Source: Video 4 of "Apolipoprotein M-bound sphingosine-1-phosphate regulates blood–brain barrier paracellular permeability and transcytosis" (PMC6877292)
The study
ApoM is the main carrier of S1P in blood. The authors use two-photon microscopy in living, anaesthetised mice, through an acute craniotomy over the somatosensory cortex, to test how apoM and the S1P receptor 1 (S1PR1) affect passage of molecules from blood into brain.

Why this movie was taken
It shows the drug-treated group. Apom-/- mice received the S1PR1 agonist SEW2871 (i.p.) 150 min before imaging. Three fluorescent tracers were injected into the blood one after another, 30 min apart, and the same brain volume was filmed after each. Panels, left to right: FITC-dextran (FITC-dx, 10 kDa), Alexa Fluor 488 (0.643 kDa), sodium fluorescein (NaFluo, 0.365 kDa). Each tracer was injected 1 min before its first frame. Colour (scale 1 to 5) is fluorescence relative to that recording's first stack, not raw brightness. Each image is a maximum projection of a Z-stack about 114 µm deep, one per minute; printed clock 0 to 30 min. Scale bar 100 µm.

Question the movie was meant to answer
How does the signal of each tracer change over time in the brain tissue and in the vessels of treated Apom-/- mice, and does it differ between tracers?

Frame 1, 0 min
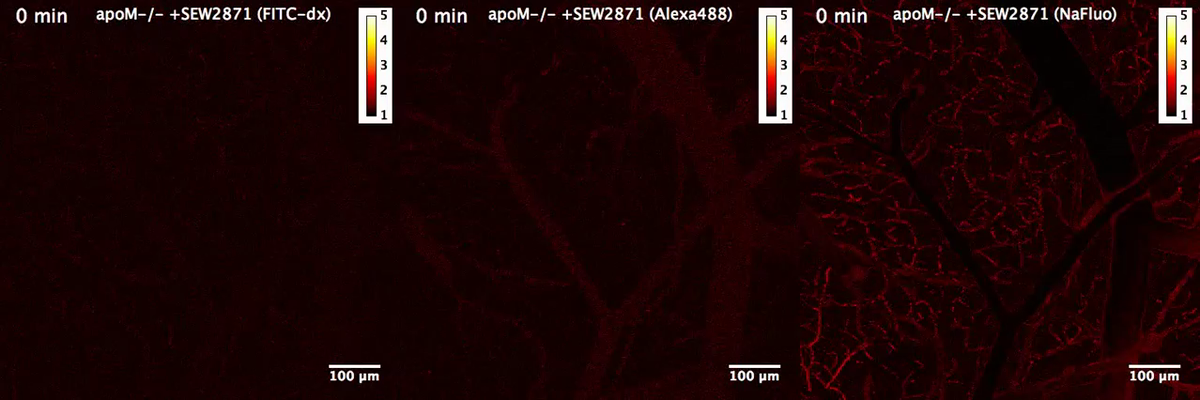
The system is the blood-brain barrier of a living mouse's somatosensory cortex: large surface vessels, their branches, and a capillary mesh supplying the parenchyma. Endothelial cells sealed by tight junctions, with little vesicular transport and supported by pericytes and astrocyte endfeet, normally keep small polar solutes in plasma. S1P acting on endothelial S1PR1 is known to support this seal. These mice lack apoM, S1P's main carrier, so SEW2871 tests whether activating the receptor directly can compensate. The three tracers grade the test by size: a gap that holds back 10 kDa dextran may still pass fluorescein.

Each tracer has circulated for about a minute, and no spread into tissue is evident. FITC-dextran is near 1 throughout and Alexa only marginally higher along large vessels; because values are relative, dark means unchanged or lower, not tracer-free. In the NaFluo panel the capillaries are beaded and raised and the parenchyma between them is dark, while the large vessels split: the upper trunk and a forked branch sit at or below 1, but the lower trunk's margins and several neighbouring large vessels are raised. Plasma NaFluo is probably near its peak here. The dark vessels may be so bright that the detector saturates, which would pin their ratio at 1, so this split does not identify arteries and veins. A stack divided by itself would read 1 everywhere, so the reference probably averages in slightly later stacks. The beading could be red cells passing through narrow lumens or ratio noise, rather than leak. Barrier performance will show in how the parenchyma between vessels changes from here.

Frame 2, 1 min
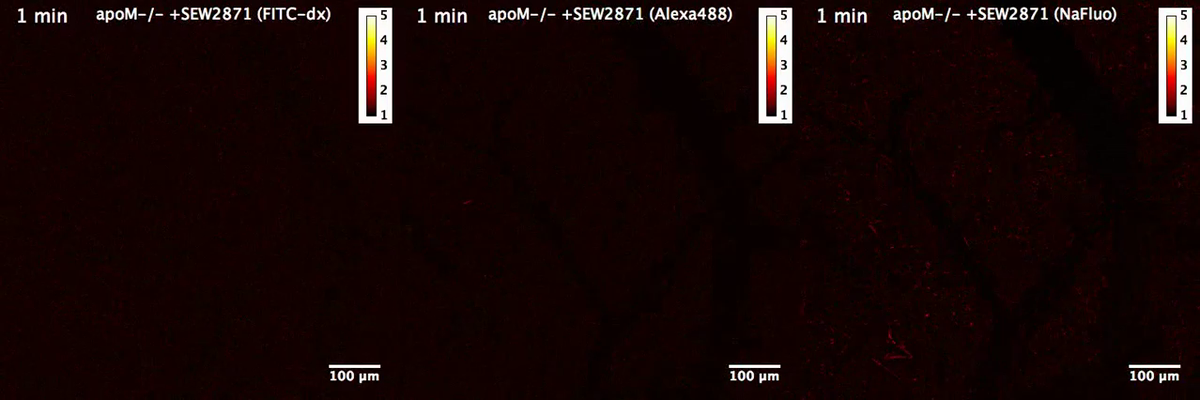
Plasma is already losing the two small tracers, while the endothelium shows no clear leak into the parenchyma. The large Alexa vessels, slightly raised a minute ago, now appear as dark silhouettes at or below 1. In the NaFluo panel the large vessels that were raised have dropped too, joining the trunk and forked branch that were dark from the start. Small hydrophilic dyes are known to leave blood quickly after a bolus, by spreading into the interstitium of leakier organs and by renal filtration, and this probably explains the fall; in rats, fluorescein stays largely unbound in plasma and distributes between blood and peripheral organs while being mostly excluded from brain (PMC3702610). FITC-dextran stays near 1, with its large vessels at most faintly darker than tissue, so it shows no comparable early loss.

The NaFluo capillary mesh has mostly faded to scattered specks and a few short segments. Such rapid loss without a halo favours a signal inside the vessels, falling with plasma dye, over dye trapped outside them. The parenchyma looks faintly brighter than the vessels mainly because the vessels dimmed, so this contrast alone is not evidence of entry into brain.

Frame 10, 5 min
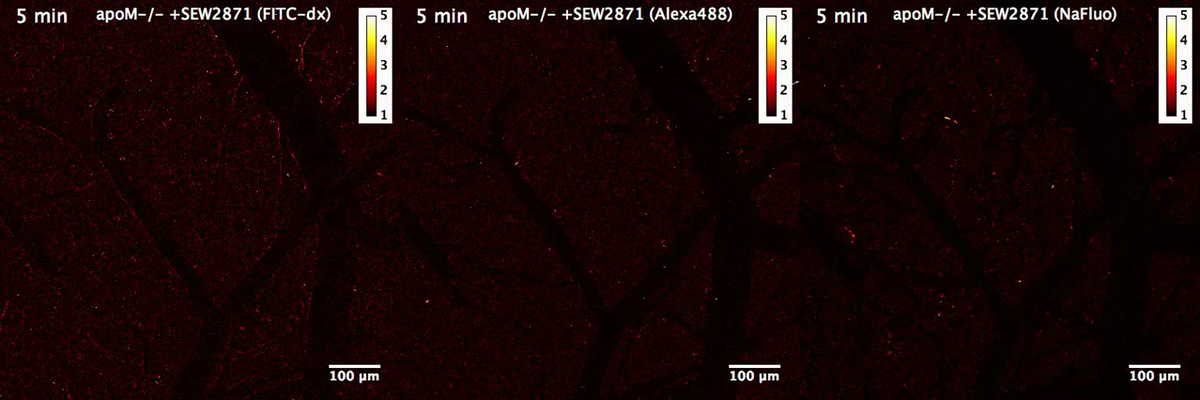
Plasma is now losing the 10 kDa dextran as well: large FITC-dextran vessels, barely distinguishable from tissue at 1–2 min, become dark silhouettes by 4–5 min. Dextran loss is therefore delayed rather than absent, as expected if its larger size slows escape into peripheral tissues and renal filtration. Alexa and NaFluo vessels remain at or below 1.

The endothelium still shows no convincing leak. Parenchyma turns grainy in one abrupt step, at 2 min for dextran and Alexa and at 3 min for NaFluo, and then does not climb. The companion wild-type and untreated Apom-/- recordings take the same step at 3 min. A step shared across genotypes and tracers is probably ratio noise appearing once stacks fall outside the reference, not tracer entry.

Fine dextran lines emerge along large-vessel margins and small branches at 4–5 min. They lie mainly on the same side of vessels throughout the field, as expected if the tissue has shifted slightly sideways and fresh lumen now covers what was tissue; dye at the wall should not prefer one side.

In the NaFluo panel, isolated capillary-like segments brighten at 2–3 min and then vanish without a halo, suggesting changing capillary filling or position. A few puncta persist at 4–5 min, but their identity is unclear.

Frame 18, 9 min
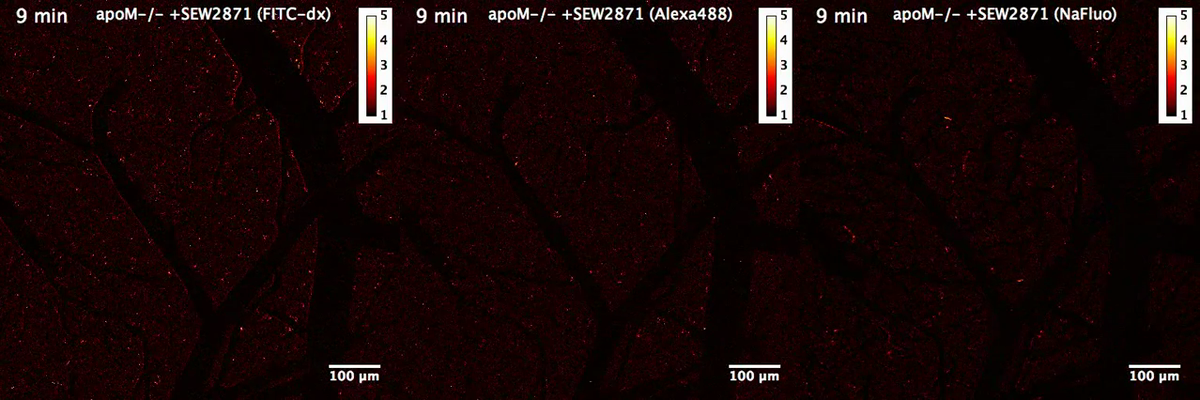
Plasma keeps losing dextran while the endothelium still holds back all three tracers. The large FITC-dextran vessels darken most clearly between 4 and 7 min, and smaller branches then stand out as dark lines. By 9 min its vascular pattern resembles Alexa's, so the heavier tracer is following the same decline later, probably through renal filtration and escape into leakier organs. Small Alexa and NaFluo branches also become easier to trace as dark lines.

Parenchyma shows no progressive rise or widening halo around vessels, even for NaFluo, the smallest probe; dextran tissue even drifts slightly down. That fits a tight paracellular barrier, though this recording alone cannot credit it to S1PR1 activation.

The fine dextran lines persist and still favour one side of vessels across the field. The dextran vessel pattern is itself creeping toward that side by a fraction of a micrometre over these minutes, so displacement is the likeliest cause. Stationary dextran puncta become more repeatable from minute to minute; vesicular uptake by endothelial or perivascular cells is possible.

NaFluo puncta come and go without falling in number, so they neither accumulate nor clear. A beaded NaFluo line has appeared along one margin of a branch since about 7–8 min, and a short segment beside a large vessel holds its place.

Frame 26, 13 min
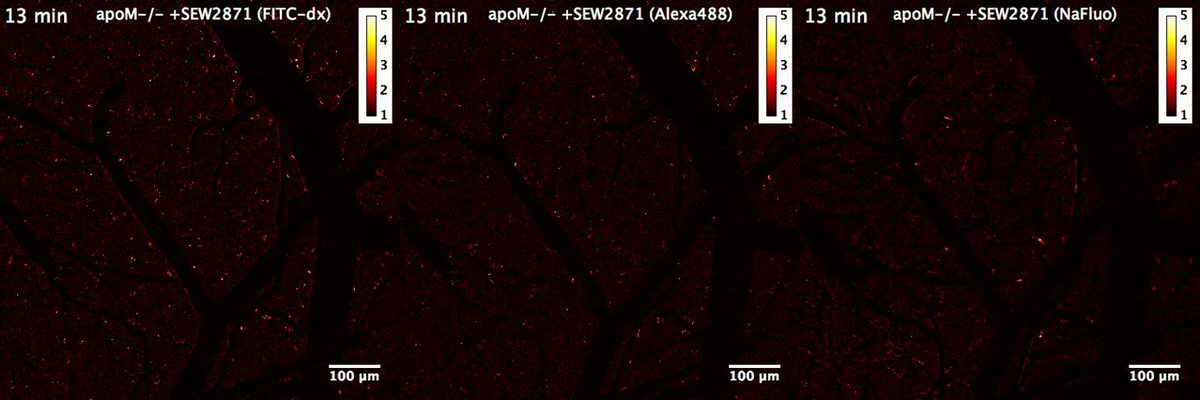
NaFluo begins a very slight rise in the parenchyma at about 11–13 min, while dextran and Alexa tissue drift slightly down, so the first sign of passage by the smallest dye appears here. The rise is barely above its earlier level but is found across most of the tissue rather than at one vessel. Small branches consequently stand out more sharply as dark lines, helped by plasma dye that is still low. Grain in dim tissue alone would not lift one tracer and not the other two, though a slow depth shift in that recording could. No halo spreads from any vessel.

NaFluo also has stationary structures. A beaded, capillary-like segment dims from 9 to 13 min, while a thin branched one holds its place. Spots beside a mid-sized vessel become more distinct around 11 min, and some remain. Such uneven behaviour suggests local changes in capillary filling or position rather than a general barrier failure, though focal dye retention at the wall is possible. A fine NaFluo line strengthens along a small branch near the large vessel; it resembles the dextran edge lines, but the NaFluo vessels have not shifted sideways measurably, so a local calibre or depth change, or dye at the wall, would have to explain it.

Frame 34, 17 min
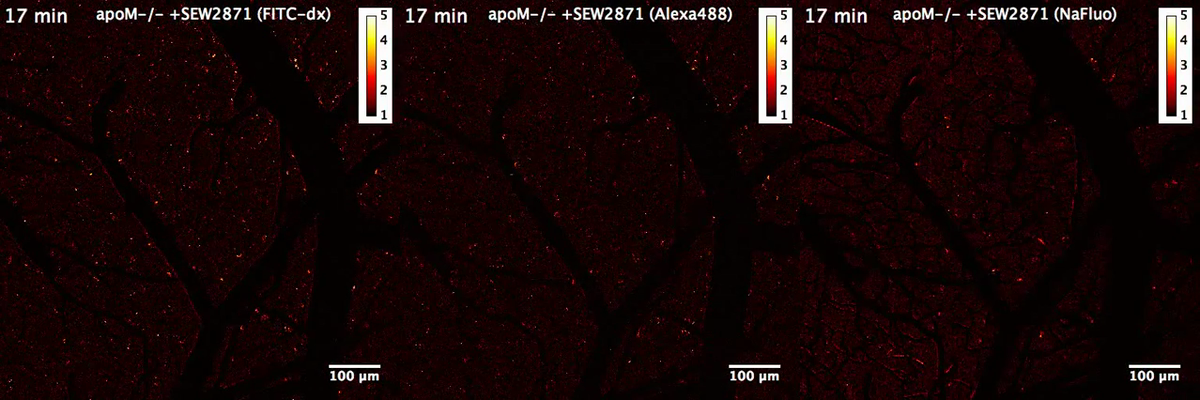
The three tracers now diverge plainly: the parenchyma in the NaFluo panel keeps rising, at about 1.5–2 hundredths of its starting value per minute at most, while dextran and Alexa tissue stays flat or falls slightly. The rise that was barely detectable at 13 min is visible by 15 min and reaches about 1.1 at 17 min, still near the bottom of the scale. Small branches and capillaries consequently form a finer dark network, since their ratio falls behind that of the tissue around them.

Slow passage of the smallest dye across the endothelium, through residual paracellular gaps, would fit this size order. The rise lifts tissue everywhere and lacks perivascular halos; short diffusion distances between capillaries could blur any gradient. Noise is an unlikely cause, since every part of the tissue rises together.

The beaded NaFluo line strengthens along one margin of a branch, and short capillary-like segments brighten elsewhere. Unlike the dextran lines, NaFluo lines do not favour one side across the field, so a sideways shift does not explain them; local calibre or depth change is possible, as is dye held at the wall. Paired puncta stay fixed without spreading.

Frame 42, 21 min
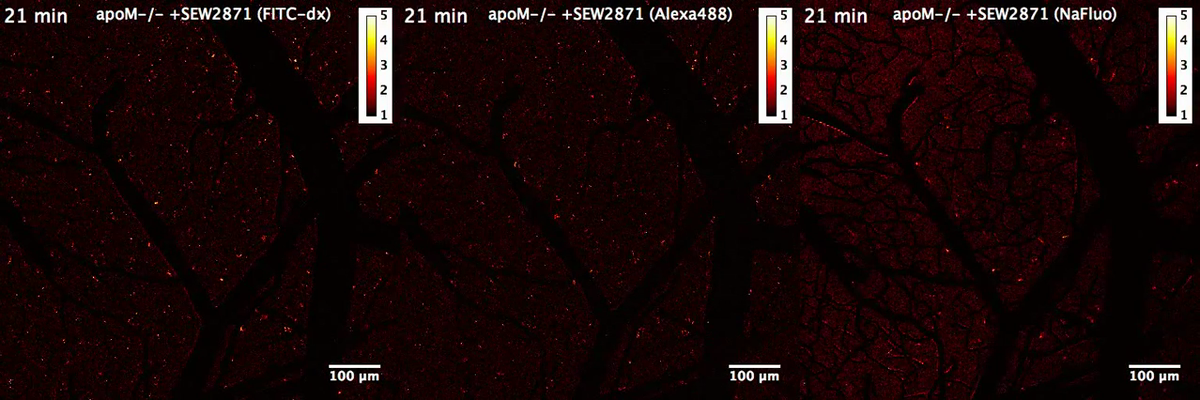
NaFluo is probably entering the parenchyma slowly, while the barrier still shows no comparable passage of Alexa or dextran. From 17 to 21 min the NaFluo tissue rises steadily, to about 1.14, so capillaries sharpen into a nearly continuous dark network, while tissue in the other panels barely changes. The steady, field-wide rise makes noise an unlikely explanation. Passage of the smallest dye across many capillaries, probably through residual paracellular gaps, would fit its diffuse pattern and lack of halos. The signal remains low and is becoming somewhat stronger in tissue farther from the trunk vessel, so regional permeability or a slight depth shift could contribute.

Dark capillaries mean that plasma NaFluo has fallen relative to its first stack, not that plasma holds less dye than tissue.

The beaded line beside one branch brightens further but does not widen into tissue, which argues against a focal leak. Its regular beads sit along a sharp oblique vessel margin and may be sampling of that edge; a local change in calibre or depth would do this without moving the rest of the field. The fixed puncta also show no spread.

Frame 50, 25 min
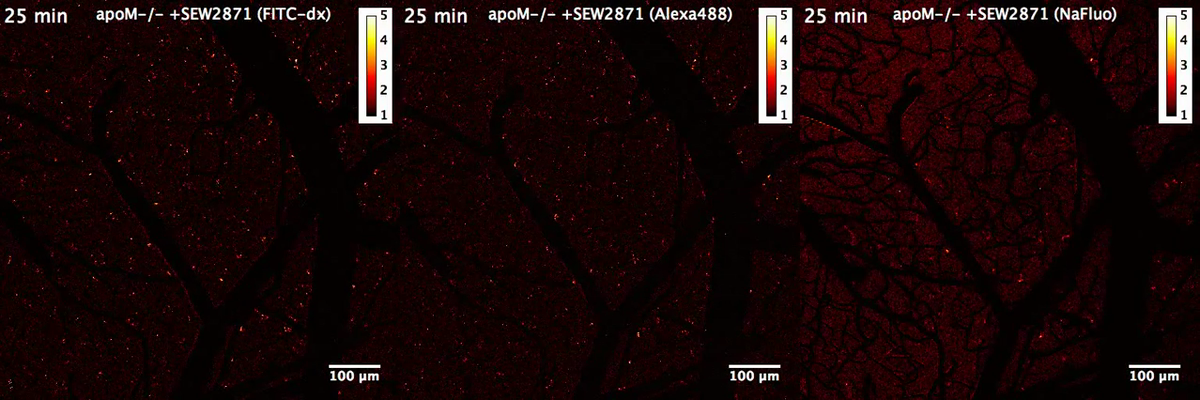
NaFluo continues to build up in the parenchyma, to about 1.2 by 25 min, while Alexa and dextran tissue stays flat, so the divergence between tracers now holds over more than ten minutes. The rise is close to linear, still near the bottom of the scale, and spreads through tissue between vessels without a halo. This strengthens the case for slow, distributed passage of the smallest dye across the endothelium rather than rupture at one vessel. It also suggests that receptor activation leaves some permeability to NaFluo, although a barrier in an untreated healthy mouse may not be perfectly closed to it either.

Even the finest capillaries become clearer as dark lines from 21 to 25 min, because tissue around them brightens while their own ratio barely changes. Dye is therefore gaining outside the vessels relative to their lumens, not rising everywhere together.

The beaded line beside the branch stops strengthening after about 22–23 min and dims by 25 min without spreading, and some short capillary-like segments that were bright at 21 min also fade. That argues against growing focal leaks, as do the stationary puncta.

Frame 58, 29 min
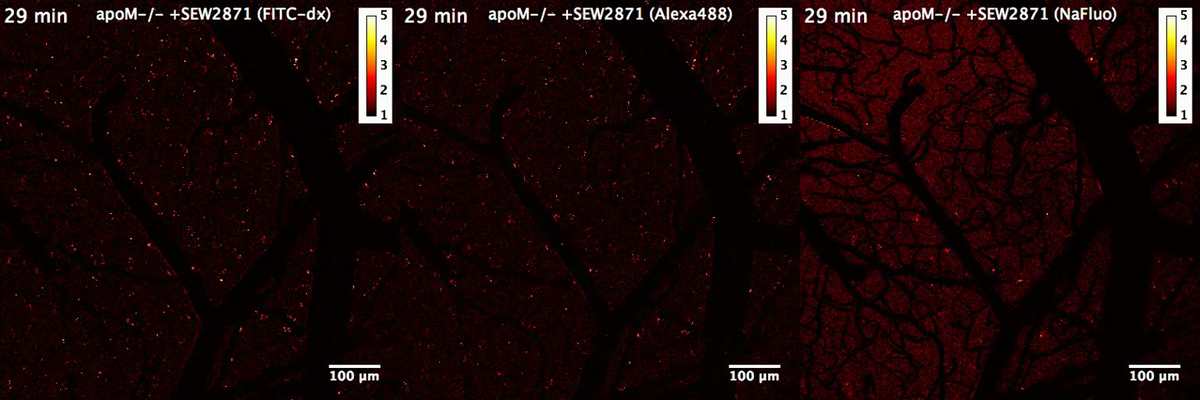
NaFluo keeps entering the parenchyma through 29 min at an undiminished pace, while the endothelium still shows no comparable passage of Alexa or dextran, whose tissue signal stays flat. The NaFluo tissue reaches about 1.24 and remains near the low end of the scale, without haloes. Passage spread across many microvessels, probably by a paracellular route, still fits best. The rise is greatest in tissue farther from the trunk vessel, so entry, depth or background is not uniform across the field.

The finest capillaries remain sharp dark lines against the brightening tissue, so plasma dye is not recovering. The beaded line and fixed puncta persist without spreading, so they still do not look like growing leaks.

The tracer difference suits a barrier that restricts by size, but NaFluo was also injected last. Time under the craniotomy, waning SEW2871 action and residual earlier dye in the baseline could therefore contribute. Whether the agonist reduced leakage requires comparison with untreated Apom-/- mice.

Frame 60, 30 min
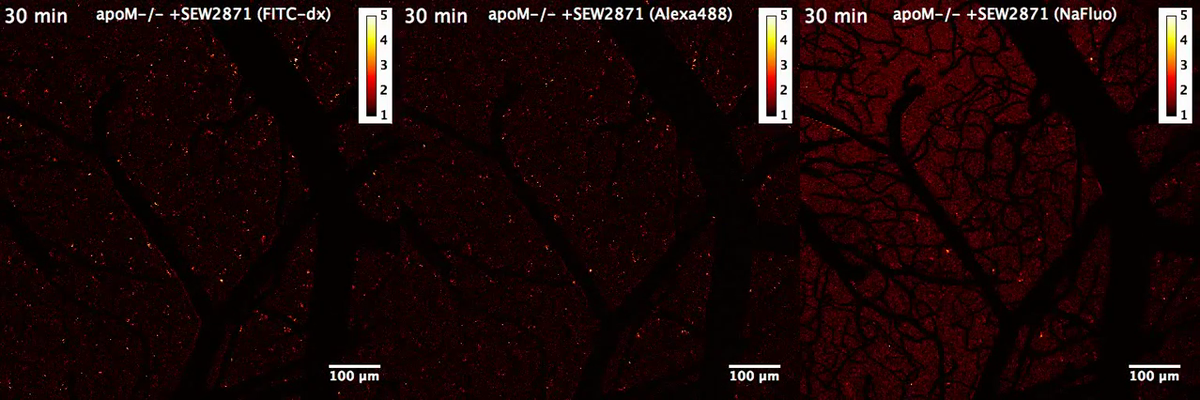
NaFluo keeps rising in the parenchyma in this last minute, by about as much as in the minutes before, while Alexa and dextran tissue stays near baseline and the capillary network remains dark. From about 15 min to the end the rise is nearly linear, so NaFluo entry has not reached a plateau within the recording. The beaded line and fixed puncta stay in place without spreading.

Over the full 30 min, all three tracers fall in the large vessels, dextran later than the small dyes, while only NaFluo rises in parenchyma, ending near 1.25. The treated endothelium therefore probably still admits some of the smallest dye, diffusely. Size may not be the whole reason, since Alexa is less than twice NaFluo's mass yet shows no matching rise; charge, plasma-protein binding or transporter handling could also separate them.

In the companion recordings, NaFluo ends near 1.3–1.4 in wild-type mice and near 2.6–3.1 in untreated Apom-/- mice on the same scale. The treated cortex thus behaves like the wild type, as expected if S1PR1 activation restores the seal that apoM-borne S1P normally supports. These are different animals, each divided by its own first stack, so they support a protective effect without measuring it.

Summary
The cortical endothelium separates plasma from brain tissue through tight junctions and low vesicular transport, and S1PR1 signalling is known to support this seal. At 0 min tissue shows no clear tracer entry. Plasma then clears: Alexa and NaFluo large vessels sit at or below 1 by 1 min, and dextran vessels darken by 4–5 min and most steeply between 4 and 7 min. The delay probably reflects slower renal filtration and escape of the 10 kDa tracer into leakier organs.

No vessel develops a spreading halo. Dextran and Alexa parenchyma turns grainy in one step at 2 min, as it does a minute later in wild-type mice, and then stays flat or falls slightly. NaFluo tissue begins to rise at about 11–13 min, is plainly brighter by 15–17 min, and climbs almost linearly to about 1.25 at 30 min without a plateau, outlining capillaries as a dark network. Slow passage across many microvessels, perhaps through residual paracellular gaps, fits this diffuse signal best. Dark vessels have lost dye relative to their own first stack; they need not contain less dye than tissue.

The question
The movie answers the time course. All three tracers decline in large vessels, later for dextran (compare 0, 1 and 5 min). In tissue, dextran and Alexa stay near baseline, while NaFluo rises modestly and diffusely (13, 17, 25 and 30 min). The tracers therefore differ, most clearly at 25 and 30 min.

The companion recordings supply the missing comparison. NaFluo tissue ends near 1.25 here and in a second treated recording, near 1.3–1.4 in wild-type mice, and near 2.6–3.1 in untreated Apom-/- mice, where it already rises by 5–10 min. Treated cortex therefore resembles wild type, which supports a protective action of SEW2871. These are single recordings of different animals, so the size and certainty of the effect need the group data. Clipping below 1 hides later plasma decline, each recording has its own baseline, and NaFluo was injected last, so injection order could add to its rise.

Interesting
1. NaFluo and Alexa separate despite less than a twofold mass difference, and they do so far more in the companion untreated recording (about 3.1 against 1.2). Charge, protein binding or transporter handling may matter alongside size; in mouse brain slices, fluorescein is exported into vessels by a probenecid-sensitive organic-anion transporter (PMC11513102). Confidence is high for the difference, low for the cause. Randomise injection order, measure free plasma dye and inhibit organic-anion transporters.

2. The fine lines along vessel margins seem to have different origins. Dextran lines lie on the same side of vessels across the field, and that field drifts about 2 µm toward that side, so displacement probably explains them. NaFluo lines show no preferred side and almost no sideways drift; calibre change, a local depth shift or dye at the wall remain open. Confidence is moderate for dextran, low for NaFluo. A second-colour vessel-wall label with raw intensities would distinguish these.

3. Many puncta persist without spreading. About a third of those in dextran recur in Alexa, many times more than chance, and the matches follow the tissue's shift between the two recordings rather than fixed image positions. They are therefore probably real structures in the tissue, not detector artefacts: perivascular macrophages, endothelial vesicles or autofluorescent deposits. Confidence is moderate for their reality, low for identity. Pre-injection and spectral imaging, with CD206 or endosomal labelling, would test this.

